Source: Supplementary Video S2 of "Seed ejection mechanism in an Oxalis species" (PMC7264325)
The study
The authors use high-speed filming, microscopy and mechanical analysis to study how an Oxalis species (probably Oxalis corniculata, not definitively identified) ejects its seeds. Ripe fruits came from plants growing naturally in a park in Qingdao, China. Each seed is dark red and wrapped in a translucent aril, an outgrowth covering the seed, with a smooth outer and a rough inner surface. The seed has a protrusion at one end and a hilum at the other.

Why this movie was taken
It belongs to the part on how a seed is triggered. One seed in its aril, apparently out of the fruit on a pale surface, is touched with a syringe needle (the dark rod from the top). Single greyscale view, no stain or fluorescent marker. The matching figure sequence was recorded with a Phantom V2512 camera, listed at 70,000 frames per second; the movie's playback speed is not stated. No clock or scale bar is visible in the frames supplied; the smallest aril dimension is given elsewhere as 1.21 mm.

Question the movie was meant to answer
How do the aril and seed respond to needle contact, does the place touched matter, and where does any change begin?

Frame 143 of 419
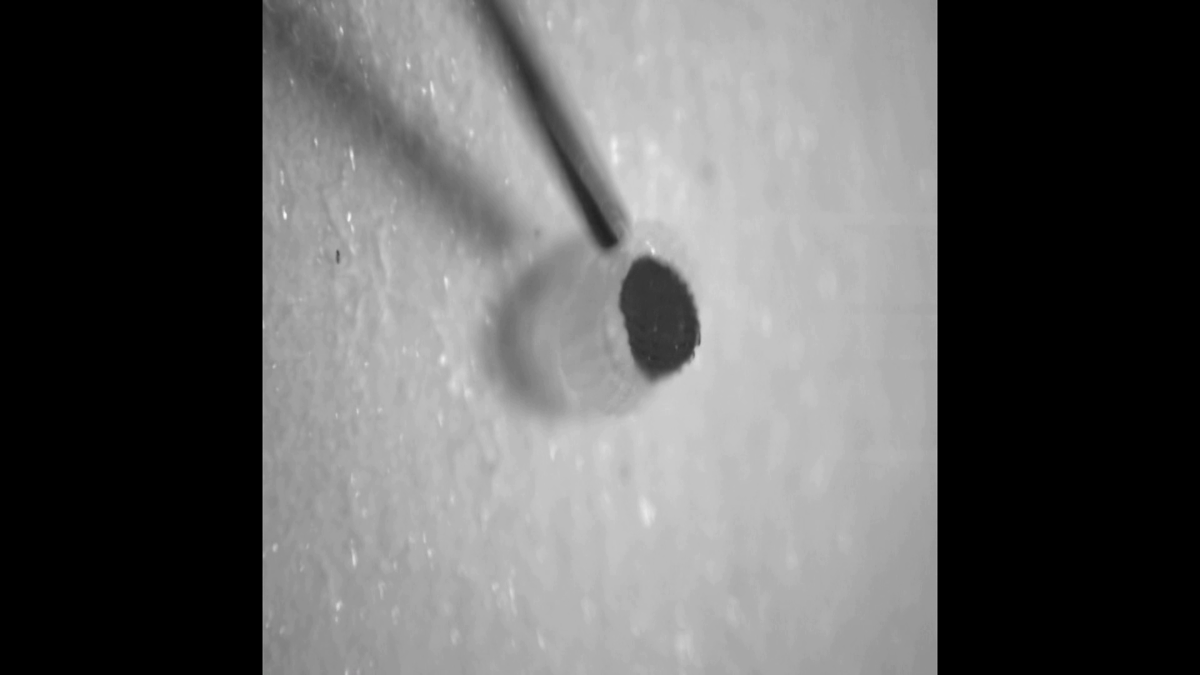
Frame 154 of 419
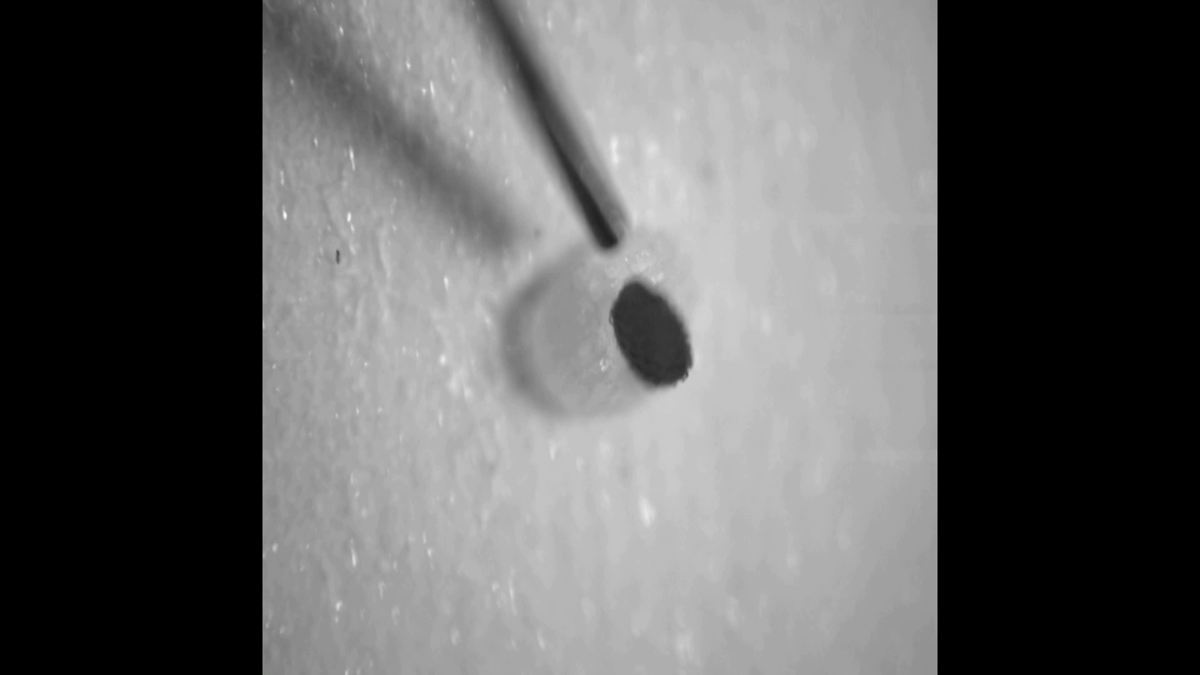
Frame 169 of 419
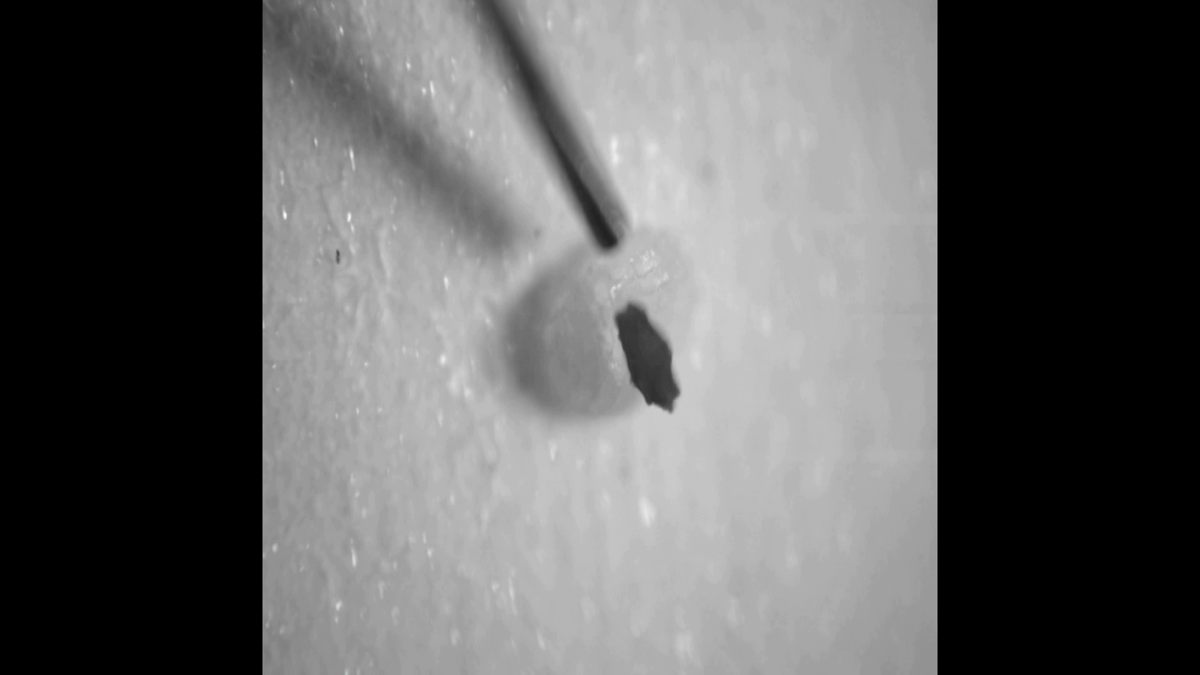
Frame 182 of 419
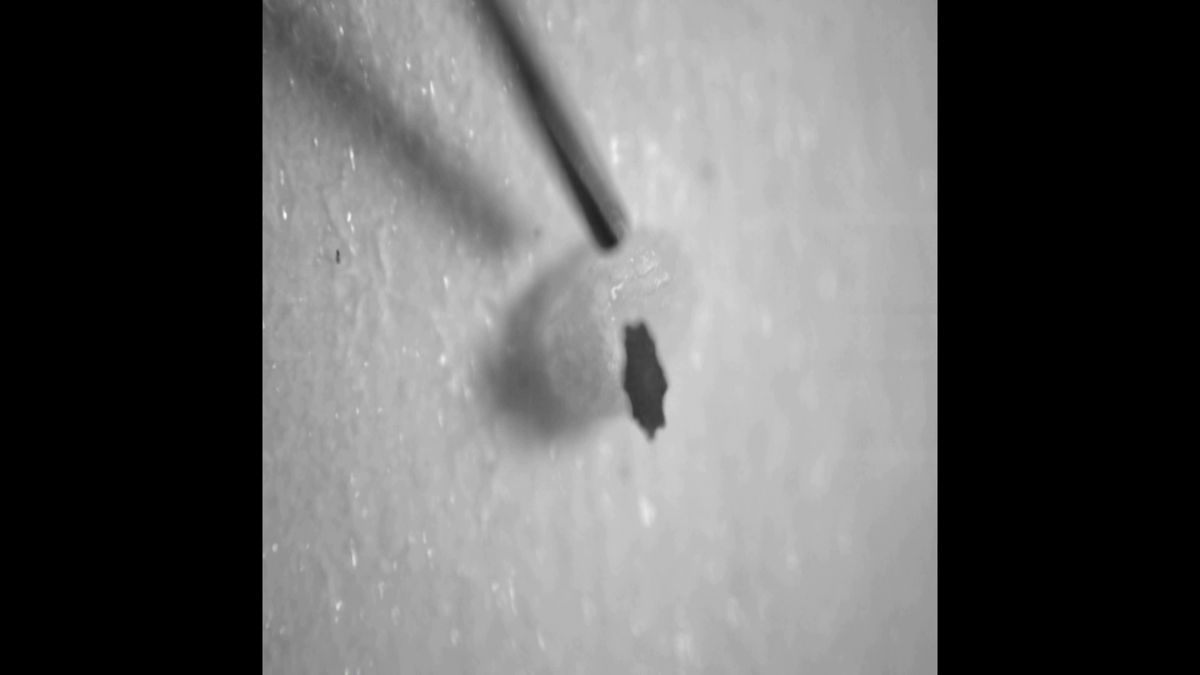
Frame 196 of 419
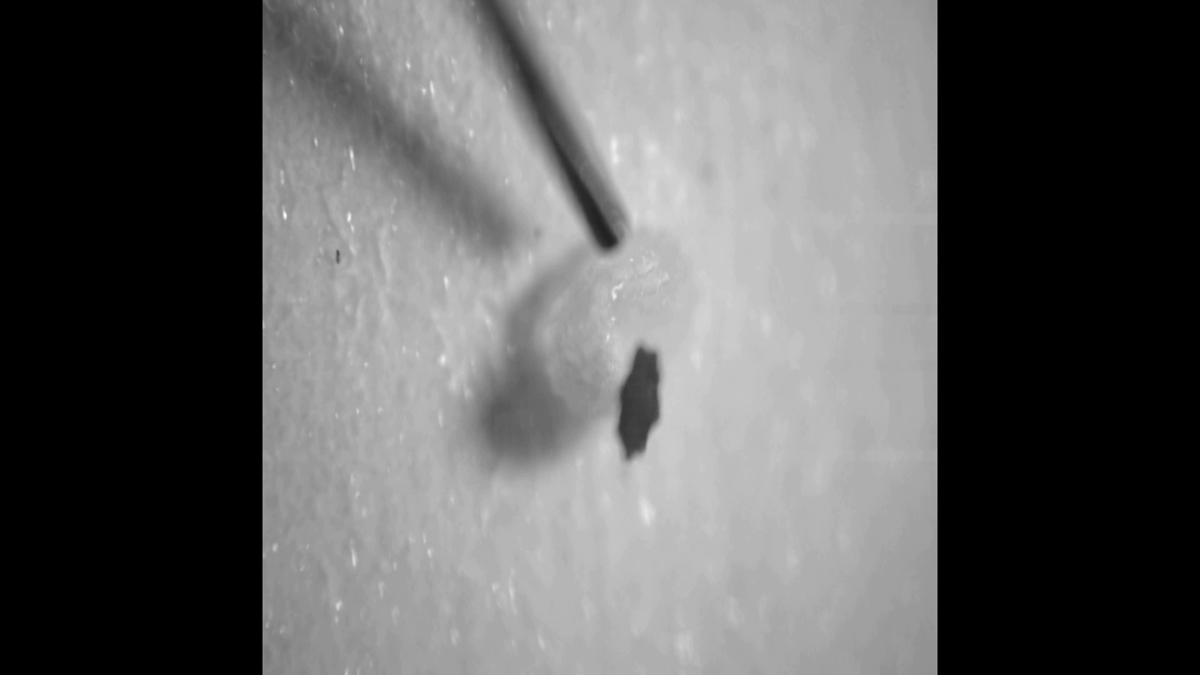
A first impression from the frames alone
The seed leaves along its long axis, roughly at right angles to the coat's sweep. Seen: the aril edge sweeps sideways from the flank facing away from the needle toward the needle side. The seed travels away from the needle, roughly along its original long axis, with a slight drift toward the side the aril peels to. It does not pop out sideways through the opened flank. Inference: the strongest push may come from tissue closing behind the end near the needle, like a squeezed slippery pip, with the everting sheet mainly uncovering and spinning the seed. The needle or surface could also act as a backstop for the aril. Note 4's simple off-centre push does not by itself explain this direction.

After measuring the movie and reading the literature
Loose Oxalis seed flies off tumbling, not through crack
In the one filmed release of an Oxalis seed lying loose on a surface, the coat peeled sideways while the seed left away from the needle, roughly along the line in which it had been lying, tumbling and at about a third of the speed reported in the fruit.

An Oxalis seed is fired by its aril, a stressed coat that splits and turns inside out. This movie is the only one of the paper's four showing a seed triggered outside the fruit, so everything here rests on one release. Three tests that would decide the matter cannot be run: a second view, repeats with other supports, and groove direction at release.

What is seen. The coat opens obliquely beside the needle, then its edge sweeps left. The seed flies straight, 11 degrees left of straight down, or about 15 after correcting the movie's narrow aspect. It never heads toward the margin that cracked. The path lies 16-33 degrees from the axis along which the seed had been lying. Shadow and seed separate slowly, suggesting a rise of only 10-20 degrees, and the needle stays still.

One part of the original wording fails. The seed does not keep its axis along its path. Its pointed end is down at frame 145 and up by 237, so it turned about half over in roughly 1.2 ms. This also corrected my first account, which took the changing outline for roll.

The sideways sweep is ordinary: two lobes peel off the flat faces and the seed leaves between them, as Fig 1c draws and S1 shows. The direction in the plane between the lobes is less expected. The paper says grooves across the seed stop it slipping and steer it along the grooves, citing a 45-degree launch of five seeds in fruits. Here the path is 57-74 degrees from the starting groove direction. Because the seed was turning while pushed, this does not refute the paper. Speed is about 1.35 m/s against 4.7 m/s in the fruit.

The cause is inferred. The needle end moves first, as the left lobe completes its eversion, and the seed then tumbles, so the push was off-centre. Needle, surface or adhesion probably took the recoil (about 55%). A squeezed pip is less likely: tissue behind the seed was already in place and does not follow it, and a central squeeze would not give such tumbling.

Fig 3b prints these frames without discussing direction or tumbling. Searches found no report of it. The nearest opened papers besides the source are a hydrogel catapult that depends on its substrate and froghoppers that spin and lose speed on glass. What is left as new is modest: one measured release suggesting, not showing, that support by the pericarp helps aim the seed.

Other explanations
1. Squeezed pip (tissue closing behind the needle end). For: needle end moves first, rough aril tissue lies at that end. Against: that tissue was there before the seed moved and does not follow it; half-turn tumble means the push was off-centre; the rounded end is behind at first, a poor taper for a pinch. About 0.15.

2. Intrinsic lengthwise launch, also in the fruit. Against: Fig 2c shows one flying seed with its axis roughly crosswise to its path, and the paper reports 45.0 +/- 7.0 deg in 5 in-fruit seeds. About 0.07.

3. Groove-guided launch as the paper proposes. Against: path is about 57-74 deg from the starting groove direction. For, or not excluded: the seed was already turning during the push, so groove direction at release is unknown. About 0.15.

4. Mostly motion toward the camera. Against: shadow, about 10-20 deg elevation, though its calibration is assumed. About 0.05.

5. Needle strike. Against: shaft static. About 0.03.

Separate point: the sideways sweep with the seed leaving between the lobes is expected from the two-lobe geometry of Fig 1c. About 0.85 for that part.

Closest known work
PMC7264325 (source, opened) is nearest. Same event; it explains ejection by aril snap-through between two lobes and assigns direction to grooves from in-fruit data. Left as new: the measured direction, tumble and low speed of the isolated release.

PMC13642336 (opened at passages): bilayer hydrogel catapult whose output depends on substrate stiffness and adhesion. Same idea that support matters; differs in being artificial and heat-driven.

PMC5454290 (opened at passages): froghoppers slipping on glass jump at 1.1 instead of 4.2 m/s with fast spin (97 Hz). Same link of poor footing with slow, spinning launch; differs in being insects with legs.

PMC4930488 and PMC11648854 (search openings only): explosive dispersal by other mechanisms.

Squeezed-seed launch in witch-hazel is recalled from memory; checks did not retrieve it, so it remains a lead.

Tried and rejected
Corrected on re-check: I first read the narrowing and widening of the outline as roll about the long axis and gave an axis-to-path angle of 37-39 deg at release. The end-width test shows the pointed end changes from lower to upper, so the seed turned over in depth and that angle is withdrawn.

Set aside: duplicate frames (regular, do not affect direction); needle motion (a 4 px centroid change at row 215 is attributed to aril brightness, since three higher rows stay still); centroids at frames 117-150 for velocity (aril still covers part; frame 125 segmentation broken).

Not possible with these files: a second view, repeats with another contact point or support, groove direction at release. S1 was tracked as a second case but its view is not discriminating. Speed depends on the figure's scale bar and aspect, good to perhaps 25%.

